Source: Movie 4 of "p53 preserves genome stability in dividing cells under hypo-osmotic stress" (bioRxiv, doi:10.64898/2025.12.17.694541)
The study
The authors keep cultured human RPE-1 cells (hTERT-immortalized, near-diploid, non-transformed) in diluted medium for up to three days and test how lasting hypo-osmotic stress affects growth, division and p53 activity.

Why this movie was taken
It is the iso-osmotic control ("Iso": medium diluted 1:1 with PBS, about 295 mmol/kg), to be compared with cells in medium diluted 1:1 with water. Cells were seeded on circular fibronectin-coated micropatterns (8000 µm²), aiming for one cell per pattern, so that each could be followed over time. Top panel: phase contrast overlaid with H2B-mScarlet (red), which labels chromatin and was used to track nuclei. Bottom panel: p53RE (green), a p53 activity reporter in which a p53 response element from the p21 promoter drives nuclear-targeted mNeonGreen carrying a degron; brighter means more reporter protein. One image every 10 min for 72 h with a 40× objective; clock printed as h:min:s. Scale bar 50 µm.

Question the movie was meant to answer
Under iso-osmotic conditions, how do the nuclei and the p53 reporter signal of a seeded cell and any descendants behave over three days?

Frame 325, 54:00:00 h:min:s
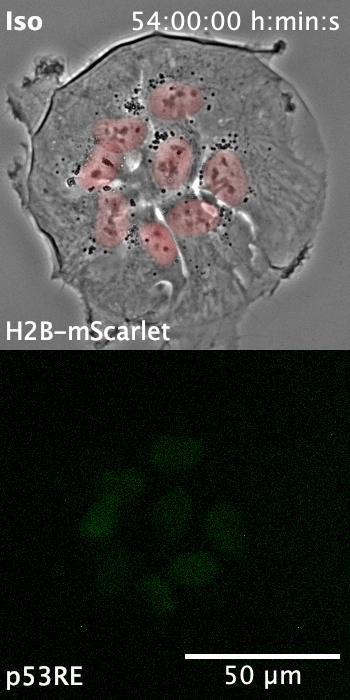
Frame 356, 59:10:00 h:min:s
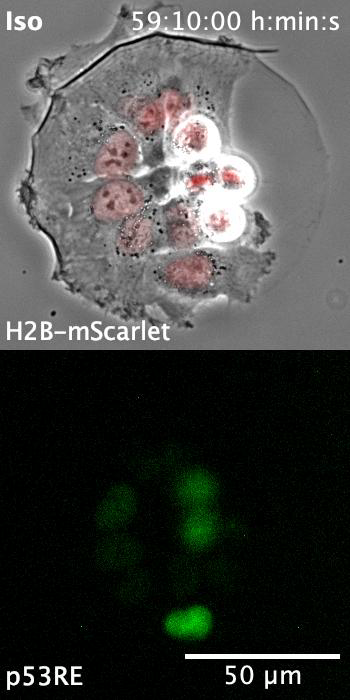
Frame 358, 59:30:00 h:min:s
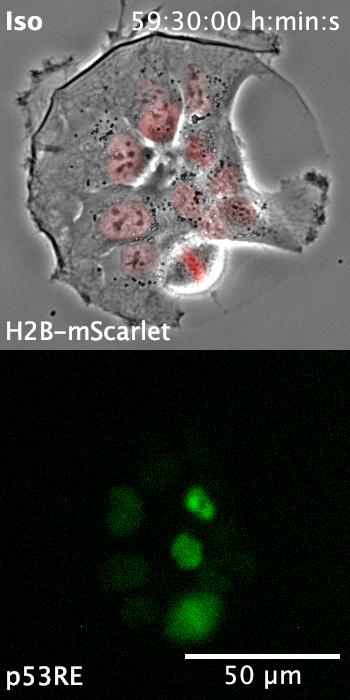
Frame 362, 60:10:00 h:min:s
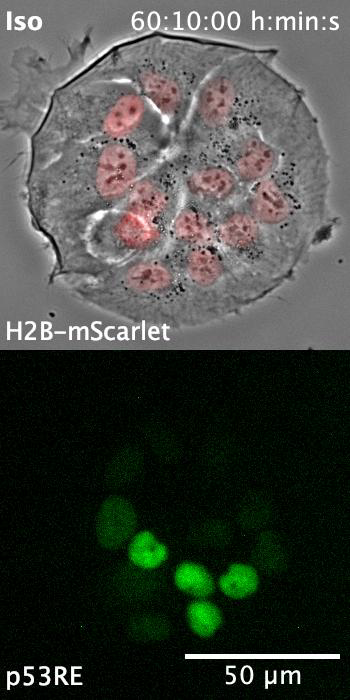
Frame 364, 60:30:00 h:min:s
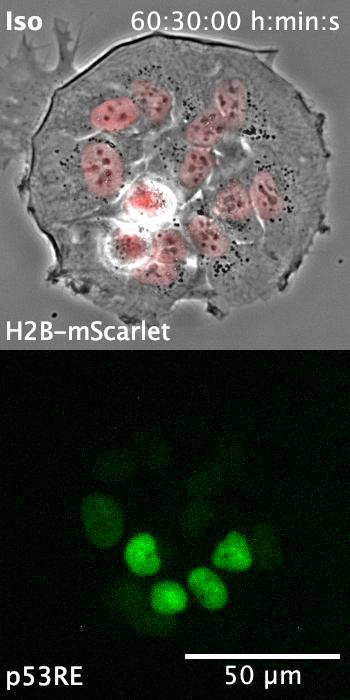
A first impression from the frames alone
The one cell that does not divide has faint p53 reporter. Seen: a large, smooth nucleus with strong H2B-mScarlet and visible nucleoli persists to 72 h without condensation, while the notes put it at least 26 h past its last division; siblings took about 13-18 h. Its p53RE is among the faint ones. So in this lineage the strongest p53 output sits in cells that divided, and the missed division lacks a visible p53 signal. Inference: slow S phase, G2 quiescence by a p53-independent route, an early p53 event that had already decayed, or replicated/tetraploid content, suggested but not shown by its size and H2B brightness.

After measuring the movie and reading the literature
One cell in the control colony stopped dividing
In a crowded control colony, one of eight cells failed to divide for about 28 hours while its p53 reporter stayed dim; its bright red nucleus is partly a brightness step in the recording, and the movie cannot tell whether it stopped before or after copying its DNA.

What cannot be tested comes first. X has no DNA, FUCCI, PCNA or p21 readout, so its cell-cycle phase and the cause of its arrest are inferred, from one cell.

A single RPE-1 cell on a micropattern gives eight cells after three rounds. Seven of eight divide between 58:30 and 61:50. The eighth, X, stays in interphase to the end, with a dim p53 reporter. That core of the first observation is right, and the tracking holds through the most dangerous crossing.

Three details change. X is probably about 28 h old at 72 h (26 h not excluded). It is not a large nucleus: before its siblings divide it has 0.83 of their median area, its growth having stalled about 5 h after birth; it looks large later beside newborn daughters. Its red glow is partly a field-wide step between frames 359 and 360. Same-frame H2B equals that of siblings about to divide and about twice that of daughters, so there is no sign of more than 4N.

The p53 statement is true but weak. X is dim after 55 h, but several daughters are as dim, and earlier X was slightly above most siblings. The two strongest cells of its round (2 of 2) divided.

Why did X stop? The pattern was sized for two divisions before crowding, and this is after three. In a FUCCI Iso colony 3 of 8 cells stay in G1 for at least 19 h, and Fig. 2E shows undivided Iso cells mostly in G1. RPE-1 arrest after serum withdrawal does not need p21; in MCF10A, crowding and starvation do not raise p53 targets. A p53-dim arrested cell is therefore expected.

Evidence against a G1 hold is real. X's H2B doubled on its cycling siblings' schedule, faster than in undivided daughters of Movies 5 and 7 over about 12 h, although those also keep accumulating H2B later. Seven siblings divided under the same crowding, and other Iso colonies still show rounded cells at 70 h. I put a G1 or early-S hold at about 45% and an S/G2 hold at about 40%.

The paper does not follow this cell: its p53RE analysis ends 9 h after the first division. The case is real, unreported where I looked, and of a known kind.

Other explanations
1) S/G2 delay or G2 quiescence with dim p53RE: about 40%. For: H2B sum 1.03-1.06x the siblings about to divide, doubling on their schedule, about 2x daughters, and not climbing further relative to them (2.04 to 1.79). Against: smaller area than siblings before mitosis (0.83x); H2B rises in undivided cells anyway; the Movie 2 holds I saw (3 of 8) were G1-red.
2) Early p53/p21 decision that had decayed: about 12%. For: X ranked above about 86% of siblings at 46-54 h; the reporter has a degron. Against: the excess is about 3 grey levels; a sibling with an equal or higher reading (cell 1) divided. A reporter this dim cannot exclude p21 inherited from the mother.
3) Tetraploid or re-replicated nucleus: about 2%. X/daughter H2B stays near 2.0 or below.
4) Identity swap or outside cell: about 1%. The 7 divisions and the followed track argue against it; the frame 277-278 step affects age by about 2 h only.

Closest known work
PMC5364389 (opened; Barr 2017, hTERT-RPE1) is nearest: 17.2% (11/64) of control cells enter a G1 arrest in full serum, dependent on p53 and p21; arrest after serum withdrawal does not need p21 and many arrested cells have low p21. Same: cell line, single-cell tracking, arrest with low p53-pathway signal. Differs: endogenous p21-GFP and PCNA, no micropattern.
PMC6433297 (opened; 2019): p53 targets rise in spontaneous quiescence only, not contact inhibition or serum starvation. Differs: MCF10A, RNA-seq.
PMC12316910 (abstract only): G2 DNA damage gives mitotic bypass; lead for rival 3.
Source preprint Fig. 2E: undivided Iso cells are mostly G1.
Left as new: one Iso lineage in which the undivided cell is p53RE-dim and the 2 brightest cells of its round divide.

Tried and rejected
Nearest-neighbour auto-tracking from frame 351 jumped between nuclei, replaced by hand anchors. Summed H2B as a DNA measure: not decisive, because it climbs in undivided cells and steps with illumination. Absolute red or green over time: rejected because of field-wide steps, except two periods of similar background. Late segmentation merges overlapping nuclei; merged objects were filtered, and the late anchors miss X in a few frames (for example 425). A literature search on G2 delay in micropatterned epithelia found nothing on point.

